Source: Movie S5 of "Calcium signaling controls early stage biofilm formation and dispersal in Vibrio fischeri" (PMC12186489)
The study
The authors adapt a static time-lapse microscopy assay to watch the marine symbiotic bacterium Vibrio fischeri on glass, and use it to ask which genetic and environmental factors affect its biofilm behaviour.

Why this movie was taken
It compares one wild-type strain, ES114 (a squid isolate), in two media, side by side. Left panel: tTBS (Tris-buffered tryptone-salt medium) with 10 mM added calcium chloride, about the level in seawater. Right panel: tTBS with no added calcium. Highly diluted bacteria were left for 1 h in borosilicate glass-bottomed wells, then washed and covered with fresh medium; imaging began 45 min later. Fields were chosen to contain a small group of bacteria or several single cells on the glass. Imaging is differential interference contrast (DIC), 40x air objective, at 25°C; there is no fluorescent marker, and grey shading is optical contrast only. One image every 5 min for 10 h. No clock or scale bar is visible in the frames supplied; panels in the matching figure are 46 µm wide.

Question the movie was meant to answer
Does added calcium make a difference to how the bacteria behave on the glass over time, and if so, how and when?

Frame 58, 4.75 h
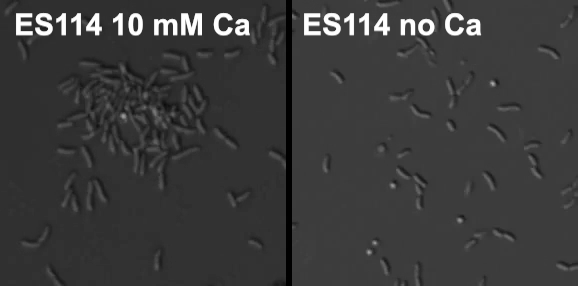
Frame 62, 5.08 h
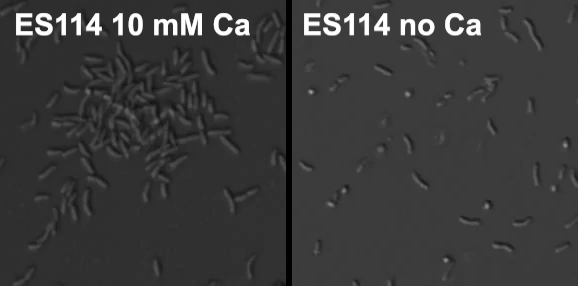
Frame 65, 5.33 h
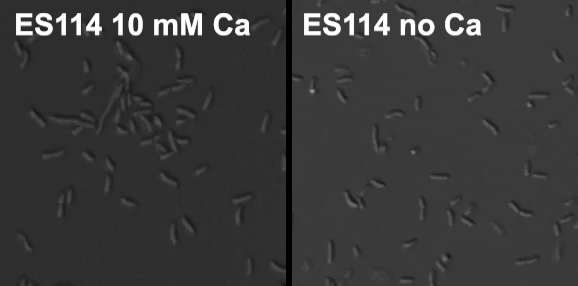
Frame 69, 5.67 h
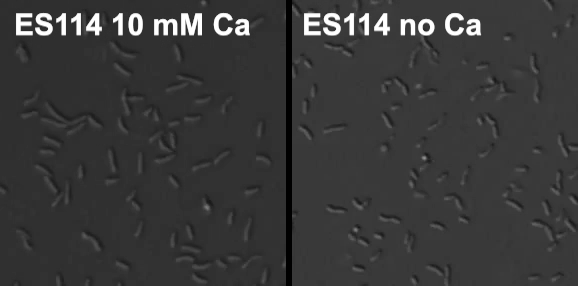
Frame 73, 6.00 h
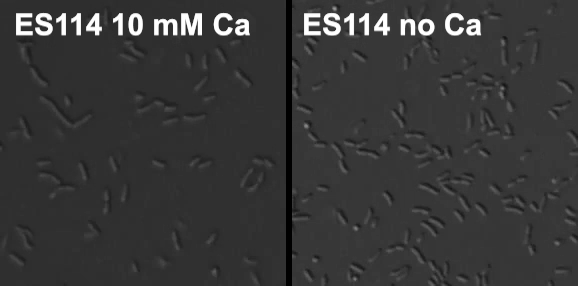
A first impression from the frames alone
Long, wide, faint strand and a diffuse haze exposed when the colony disperses. Seen: a strand about 9 µm long, wider and fainter than a rod and tapering to one end, lies in the core at 5.33 h. At 5.42 h a hazy grey patch seems to spread beside its upper end, and the strand is gone by 5.58 h. A thin curved line is also visible at the top of the core at 5.33 h. Inference: this could be stretched matrix that held the cells and was left behind, which DIC would normally hide. A chain lifted out of focus is a strong alternative. If it is matrix, cells left the material before it broke down, which would separate release of cells from matrix loss.

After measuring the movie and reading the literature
A faint strand, perhaps one long bacterium
When one bacterial colony on glass breaks up, a faint strand about 8-10 µm long shows for at least ten minutes; it is no wider than a bacterium over most of its length and shows no joints, so it may be one undivided long cell, but a thin cable of leftover material cannot be ruled out.

What the strand is was not shown: no stain or z-stack exists, and two tests on the movie went against my own first account.

As the calcium-grown colony breaks up, a faint strand about 8-10 µm long is uncovered in its core. It is there in 3 of 3 claimed frames and gone in the next. It is dimmer than ordinary cells, as the first reader said, but not wider: 3.5-4.0 px against 4.0 px for 59 rod measurements, with only the upper end broader. The haze is in one frame and does not demonstrably spread.

I first took the strand for a chain of cells lifted out of focus. If so, it should show joints. Jointed chains in the same panel do, clearly, in 3 of 3 frames; the strand does not at 65 or 66. And cells that go out of focus should broaden as they dim. Late dim rods do (median 5.5 px; only 12 of 58 narrow), but the strand stays narrow. So that account falls to about 0.1.

One undivided long cell fits better (about 0.6). It explains the width, the missing joints, and the departure together with arcs of rod width. Two of two measured multi-frame look-alikes are faint and narrow too: one in the cellulose mutant, which shifts and bends between frames, and one in the no-calcium panel where no colony formed. Such strands are therefore not confined to a dispersing calcium colony. But the look-alikes are unlabelled, and the dimness of a narrow object is not explained by focus. Vibrio filaments about 10 µm long are known in V. cholerae.

A matrix or DNA cable remains possible (about 0.25). The cellulose-mutant look-alike argues against cellulose only, and only if both are the same thing. In the triple mutant I saw long in-focus filaments or chains but no faint strand in the visible area, so the test that the first reader asked for is not passed in either direction.

A strand uncovered in a core at dispersal was seen in 1 of 15 dispersing panels, by eye. It is a single event, and no claim about dispersal in general follows.

The paper does not mention it in the passages found; Fig 5 is hourly and apparently of another field. The idea that cells can leave with matrix still in place is already stated for V. cholerae.

Verdict: the strand is real, its width was misdescribed and its nature is unknown. That release of cells was separated from loss of matrix is untested here. A membrane and DNA stain at about 5.3 h would decide.

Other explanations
Matrix or DNA cable: about 0.25. For: narrow, faint, no joints, meets cells at both ends, exposed at dispersal. Against: rod-like relief and near-rod width; ΔbcsA look-alike (excludes cellulose only for that object, if it is the same kind); a look-alike in the no-calcium panel. SYP, DNA, curli and others stay open.
Jointed chain of rods out of focus: about 0.1. For: jointed chains exist in this panel; the upper end is broad; it dims at 67. Against: no joints, and narrow while dim.
Lysed or empty filament: about 0.04. For: low contrast at near-rod width. No lysis was seen; not separable here.
Compression artefact: about 0.01 for the strand (three frames, stable axis). For the haze, a passing defocused cell smoothed by compression is likely, about 0.8; untested at this spot.

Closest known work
Nearest, opened: PMC11708025 (V. cholerae): filamentous cells typically about 10 µm, from failed division; same length and form, but induced, in another species, not seen in a dispersing colony. PMC11695861 (opened): V. cholerae dispersal can occur in under 30 min with incomplete or no matrix degradation; same idea as the first reader's, with labelled matrix; no such strand in the passages read. PMC11627390 (opened): about 75% of biovolume leaves, the rest presumably trapped in matrix or in a different state; slower. PMC12186489 (opened): source, strand not mentioned. Left as new: one unidentified strand uncovered in a V. fischeri core; no mechanism.

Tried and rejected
First draft's reading (jointed chain lifted out of focus, 0.83) and its label 'artefact' are withdrawn after a check: no joints, and defocused rods broaden while the strand does not. Orientation shading as sole cause: rejected. Line detector: a check returned nothing; a check found the strand but fired on chains, packed cells and labels, so it was not used for counting. Tracing the strand at 62-64 was inconclusive. The S6 one-frame strand is broader (4.5 px) than rods there (4.0, n=3) and may be motion or defocus, so it is not counted as the same kind. The triple mutant does not supply the strand, and its label hides part of the field.

